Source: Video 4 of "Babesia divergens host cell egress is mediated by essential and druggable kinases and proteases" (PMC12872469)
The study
The authors use live microscopy, transcriptomics, inhibitors and gene knockdown to study how the parasite B. divergens leaves (egress) and enters human red blood cells (RBCs) in culture.

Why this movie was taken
To test the part played by actin-based gliding motility. Infected RBCs were pretreated with cytochalasin D, which blocks actin polymerisation and gliding, then given 500 µM 8-Br-cGMP, a cell-permeable cGMP analogue used to trigger egress. Fluorescent phalloidin (Alexa Fluor 488) is in the medium; it is kept out of intact RBCs and stains the cytoskeleton of permeabilised ones. The two panels appear to show the same field: left, transmitted light (grey; almost black in the first frame, reason not stated); right, phalloidin (magenta). Live imaging at 37 °C with a 60x oil lens, one frame per 1.2 s; the printed clock runs 00:00 to 01:43 (read as min:s). No scale bar is visible in the frames shown. Cytochalasin D dose not given.

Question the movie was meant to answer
When egress is triggered with actin polymerisation blocked, what do the parasites and host RBC do, and does the phalloidin signal change, when and where?

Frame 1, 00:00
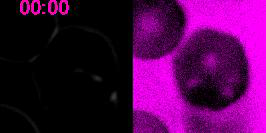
The infected red blood cell at the centre is still sealed: it excludes phalloidin, standing dark against the labelled medium, with no bright rim to suggest that the dye has reached its membrane skeleton. That skeleton is a spectrin mesh joined by short actin filaments under the plasma membrane, so phalloidin should bind it only once the membrane leaks.

B. divergens multiplies inside the red cell, where after invasion it loses its surrounding vacuole and lies directly in the host cytoplasm. To leave, it must breach the host skeleton and membrane. In related apicomplexans, cGMP activates protein kinase G, which drives calcium release and secretion from micronemes, supplying adhesins for actin-myosin gliding and, in some species, membrane-damaging proteins. In the related B. bovis, inhibitors of this kinase block egress (PMC8379152). Here 8-Br-cGMP supplies the trigger while cytochalasin D disables the actin motor, separating signalling and secretion from gliding force.

Three faint phalloidin-channel patches within the host are much weaker than the medium. They may mark parasites, which displace light-absorbing haemoglobin; for the central one the cell's dimple is an alternative, since an intact neighbour has a similar glow. Transmitted light is too dark to count parasites, and its few refractile spots are probably the rim of a cell overlapping from below rather than parasites. Nothing yet indicates permeabilisation or egress.

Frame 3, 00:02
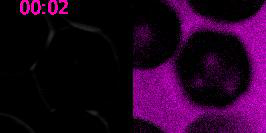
The host red cell is still sealed, and there is no sign of egress two seconds into the recording. Phalloidin stays outside it, with no labelled rim on its membrane skeleton, and the interior darkens in step with the medium and the intact neighbours. This field-wide dimming, probably bleaching or a change in focus or illumination, is not dye uptake; a leak would brighten this one cell.

The three faint internal patches keep their places but fade too. That fits light from medium above or below the cell, perhaps less absorbed where parasites displace haemoglobin, better than phalloidin bound inside. Parasite identity remains unproven.

Neighbouring red cells drift around the host, one coming up against its upper edge, so its slightly flatter contour there may be passive contact. The refractile spots withdraw with the lower neighbour, confirming that they belonged to its overlapping rim.

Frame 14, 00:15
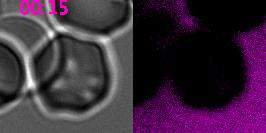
The host red cell remains sealed and its parasites stay put, so egress has not visibly started by 15 s. Transmitted light, now bright enough to read, shows four small refractile bodies in the host cytoplasm, probably B. divergens parasites or parts of them. They keep nearly the same arrangement from 4 to 15 s, with no gliding or push against the membrane. Cytochalasin D may contribute, but parasites can also sit still before egress, so this does not yet test the motor.

The earlier faint phalloidin-channel patches, including the central one, line up with these bodies, strengthening their identification as parasites. The patches fade almost completely as the medium dims, so they do not indicate growing actin labelling.

A neighbouring red cell tips on edge, then slides across the host's upper left; the arc there is its overlapping rim, not a membrane fold. The host's retained dark interior and contrasting edge argue against haemoglobin loss.

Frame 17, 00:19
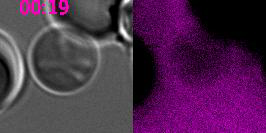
The host red cell has lost its barrier, and this happened very fast. Its outline buckled increasingly between 15 and 18 s, then by 19 s, within about one 1.2 s frame, it rounded into a smaller, smooth disc in profile and phalloidin from the medium entered, already reaching about half the medium's brightness. Neighbouring red cells still exclude the dye, so this is permeabilisation of this host.

Signal over the lower parasite near the host edge grew between 15 and 18 s, just before collapse, unlike the earlier fading patches. It may mark a first local leak, or simply thinning or indentation there. Dye now fills the lower part more than the centre, so mixing is probably incomplete. The host's weaker edge contrast suggests that haemoglobin has begun to escape, yet the interior is still about as dark in transmitted light as at 18 s. Small phalloidin may therefore be entering ahead of most haemoglobin loss, although a rounder, thicker cell could hide some loss. Rounding probably reflects osmotic swelling or a failing skeleton.

No phalloidin-bright rim has formed; binding may lag entry. The parasites, now resembling elongated bodies, remain inside. Permeabilisation therefore preceded any visible gliding, consistent with cGMP-triggered secretion of membrane-damaging factors, though secretion itself is unseen.

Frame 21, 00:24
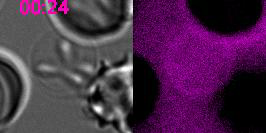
The host red cell empties into a ghost and its parasites remain inside. Haemoglobin escapes within about 1 to 2 s: by 20 to 21 s the interior nearly matches the medium in transmitted light, leaving a thin, round membrane outline. The outline keeps its size, so the envelope has become porous without collapsing or visibly tearing open. Phalloidin evens out just as quickly, so the patchy entry at 19 s was incomplete mixing.

From 22 to 24 s the ghost stands slightly brighter than the medium, with a faint lower edge. Phalloidin is probably starting to bind the exposed skeletal actin, above and below as well as at the rim.

With haemoglobin gone, four elongated parasites are clear, two apparently end to end. They hold their arrangement, none crossing the ghost's edge. This supports permeabilisation without gliding, although 5 s is too short to show that exit is blocked. The crenated red cell overlapping the ghost excludes phalloidin and is a passing neighbour.

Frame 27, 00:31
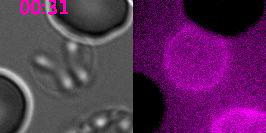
The ghost's membrane skeleton is now being labelled: phalloidin, which entered at 19 s, builds from a faint edge into a rim around almost the whole circumference, clear by 26 to 27 s and stronger at 31 s. The lag of several seconds fits entry first, then gradual binding to the short actin filaments. The ghost keeps its round shape and size and the rim shows no obvious gap, so much of the skeleton survives permeabilisation; openings too small to resolve would not show.

The four parasites tilt, the lower pair becoming more parallel, but none crosses the rim. This is probably passive turning in the ghost, not gliding. They show no distinct phalloidin labelling, perhaps because their own membranes still exclude it.

A second, brighter ghost drifts in beside this one, carrying several parasite-like bodies. It was probably permeabilised earlier and has bound more dye, suggesting retention is not unique to this host. The crenated neighbour leaves, still excluding dye.

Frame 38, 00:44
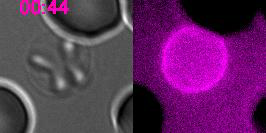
The ghost's exposed skeleton keeps gathering phalloidin, so the signal climbs gradually from 31 to 44 s even though the envelope became porous within about one frame at 19 s. In other work phalloidin binds filaments slowly, so this probably reflects the dye occupying existing short actin filaments; cytochalasin D makes new polymerisation unlikely. Rim and faces brighten together, as expected for a skeleton lining the whole membrane. The medium brightens a little by 44 s, but far less than the ghost, and intact neighbours stay dark. The ghost stays round with no resolvable gap; its flatter side lies where an intact red cell presses or overlaps it.

The parasites remain inside 25 s after permeabilisation, shifting slightly with the ghost but without directed movement. This strengthens the case that they need actin-based gliding to leave, though this movie has no untreated comparison. My count of four is less secure: the bright bodies lie in two connected rows, so some may be ends of paired or elongated parasites.

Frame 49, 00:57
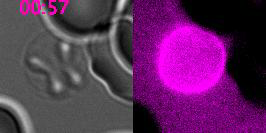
The ghost's skeleton goes on binding phalloidin while the parasites stay put, now 38 s after permeabilisation. Rim and faces gain slowly against the medium from 46 to 55 s, as expected if dye is still filling existing actin sites. The sharper jump by 57 s is different: ghost and medium step up by about the same amount, so the ghost gains nothing over its surroundings and this is an imaging change rather than a burst of binding. The lower rim looks brightest in this brighter frame, which is therefore weak evidence for more exposed actin there.

The parasites shift only slightly, together with the ghost, keeping their spacing and not crossing the rim. This passive transport supports a lack of propulsion. Each connected row tapers between two broader ends, which fits two pairs of pear-shaped parasites meeting at their narrow ends, the double paired pyriform stage known in B. divergens (PMC7565898), though two elongated cells remain possible.

An intact, irregular red cell slides against the ghost, still excluding phalloidin, and the ghost holds its round outline, so its skeleton still appears largely continuous.

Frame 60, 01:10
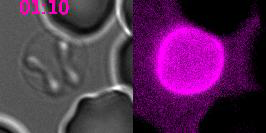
The host ghost is now a stable, dye-labelled shell with its parasites still inside, 51 s after permeabilisation. At 01:04 ghost and medium step down together, undoing the imaging jump of 57 s, and a single bright frame at 01:07 also lifts both. Beneath these steps the ghost's signal above the medium still rises slowly, by roughly a tenth to a sixth since 57 s, much less steeply than in the first 25 s after lysis. Most accessible skeletal actin is therefore probably labelled already, with the last sites still filling. The rim is also more even than at 57 s, weakening the idea of extra actin exposed at its lower side.

The irregular red cell slides away, uncovering a continuous rim with no resolvable gap; the upper side remains flattened beside another intact cell.

The parasites drift slightly with the ghost, keeping their spacing. Both rows now show a narrow link between broad ends, favouring two attached pairs, although two elongated cells remain possible. Permeabilisation alone has not released them, consistent with a need for actin-driven force.

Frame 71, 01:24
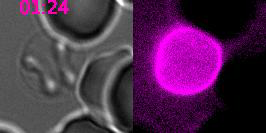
The parasites are still held in the host ghost 65 s after permeabilisation, and neither they nor the skeleton visibly changes state. Each connected row keeps its narrow link, and both shift slightly with the ghost rather than gliding within it or crossing its rim. Longer retention strengthens the case for an actin-dependent exit step, although without an untreated comparison I cannot exclude a delay from another cause.

Two intact red cells crowd in, and the thinner-looking one comes up against the ghost's lower right. The ghost edges away and flattens slightly there, with its phalloidin-labelled rim unbroken at this resolution. The emptied envelope therefore yields to contact but holds together, as a surviving spectrin–actin mesh would allow.

Ghost and medium flicker brighter together several times between 01:16 and 01:22 and fall back each time, so this is an imaging fluctuation, not binding. Between these pulses the ghost's signal above the medium changes by only about 5% or less, so phalloidin binding has probably come close to a plateau, while intact neighbours still exclude dye.

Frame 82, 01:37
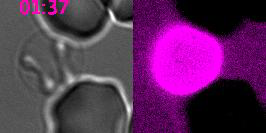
The emptied host still holds its parasites 78 s after permeabilisation, and the main change is mechanical and imposed from outside. The thinner intact red cell that had just reached the ghost slides along its lower right and presses in from about 01:26. Together with the intact cell above, it flattens the ghost into a blunt wedge by about 01:31, with a rounded end bulging between them. The phalloidin-labelled envelope bends without a resolvable break or collapse, so the remaining spectrin–actin skeleton is soft but still continuous at this scale.

The parasites do not respond visibly. One end of the right-hand row touches the intact cell's edge from about 01:25, but it still lies just inside the ghost's labelled border, so this is not exit or invasion. Both rows keep their links and spacing, further supporting retention without gliding force.

Phalloidin signal steps up at 01:26, drops at once, and steps up again from 01:36, each time by about as much in the medium as in the ghost. These steps are imaging changes, and the rim loses contrast because the ghost approaches the top of the display range, so the skeleton need not have changed.

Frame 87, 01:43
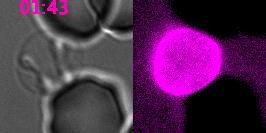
The parasites are still inside the host ghost when the recording ends, 84 s after permeabilisation. Both rows keep their links and spacing. The lower ends of both now lie against the intact red cell's edge, but that cell shifted toward them, and they remain within the ghost's border, so this is neither exit nor invasion.

The ghost stays wedged between its neighbours without tearing. Its phalloidin rim reappears, unbroken at this resolution, as ghost and medium dim together, so the dye remains on a largely continuous spectrin–actin skeleton.

Overall, this host was permeabilised and emptied within seconds despite cytochalasin D, so those steps probably do not need parasite gliding. This differs from B. bovis, where 1 µM cytochalasin D obstructed rupture of the host membrane as well as parasite exit, but without a cGMP analogue to force the signal (PMC3323635). Leaving the ghost probably does need gliding: the pores pass haemoglobin and dye, but the remaining mesh appears to hold whole parasites. Slow exit, parasite damage, incomplete separation of the pairs or phalloidin stiffening of the skeleton remain possible, since this movie has no untreated comparison.

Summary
B. divergens must breach the red cell's membrane and spectrin–actin skeleton to leave. 8-Br-cGMP, which in related parasites activates protein kinase G and microneme secretion, supplied the trigger, while cytochalasin D was present to disable the gliding motor. The infected cell excluded phalloidin until 15 s. Its outline then buckled, and by 19 s it had rounded and become permeable within about one frame. Phalloidin was already entering at 19 s, when the interior was still dark; haemoglobin escaped by 20 to 21 s, leaving a ghost with parasites inside. A labelled rim became clear only at 26 to 27 s and then strengthened, steeply to about 44 s and more slowly to about 70 s, as the dye probably bound existing short actin filaments; later brightness jumps were shared with the medium. The rim stayed unbroken at this resolution, even when neighbours pressed the ghost into a wedge from about 87 to 91 s. The parasites, in two linked rows, shifted only passively and were still enclosed at 103 s. Breaching the host and leaving it therefore look like separable steps.

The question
With actin polymerisation blocked, the host was permeabilised and emptied, but its parasites stayed in the ghost for the remaining 84 s. Phalloidin was excluded at 00:00, entered at 00:19, labelled the whole envelope by 00:44 and remained there at 01:10 and 01:43, while intact neighbours stayed dark. The movie answers clearly what happened to this host and when phalloidin changed. On gliding it answers only partly. A companion movie of 8-Br-cGMP-induced egress, whose title names no inhibitor, gives a useful contrast: that host also rounds suddenly, but three parasites cross its edge within about 1 s. Retention here for 84 s therefore fits a need for actin-based force. Still, that is one host in a separate recording, only one host was followed closely here, and some parasites stay behind even in undrugged cultures (PMC6148197). The movie also cannot show that cGMP caused the lysis, because no untriggered cell is compared.

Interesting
First, the host buckled from 15 to 18 s, before obvious dye entry, and signal rose over one parasite near its edge. In other recordings parasites dent the membrane from within just before exit (PMC6148197). Here buckling came without visible parasite movement, so it could mean early skeletal weakening with a local first leak, or just thinning. Buckling is clear; the leak is uncertain. Faster volumetric imaging with a membrane dye and small and large tracers could test it.

Second, B. bovis under 1 µM cytochalasin D failed even to rupture its host (PMC3323635), whereas this host lysed. Direct cGMP triggering may bypass an actin-dependent step, or dose and species may differ; confidence is low. A cytochalasin D dose series with and without 8-Br-cGMP would separate these.

Third, each row kept a narrow link to the end. Paired B. divergens usually detach rapidly as they exit (PMC6148197), so separation may also need actin. Persistence is clear, though two elongated cells remain possible. Membrane and nuclear labels would identify the pairs; washing out cytochalasin D, with matched untreated controls, would test whether they separate and leave.

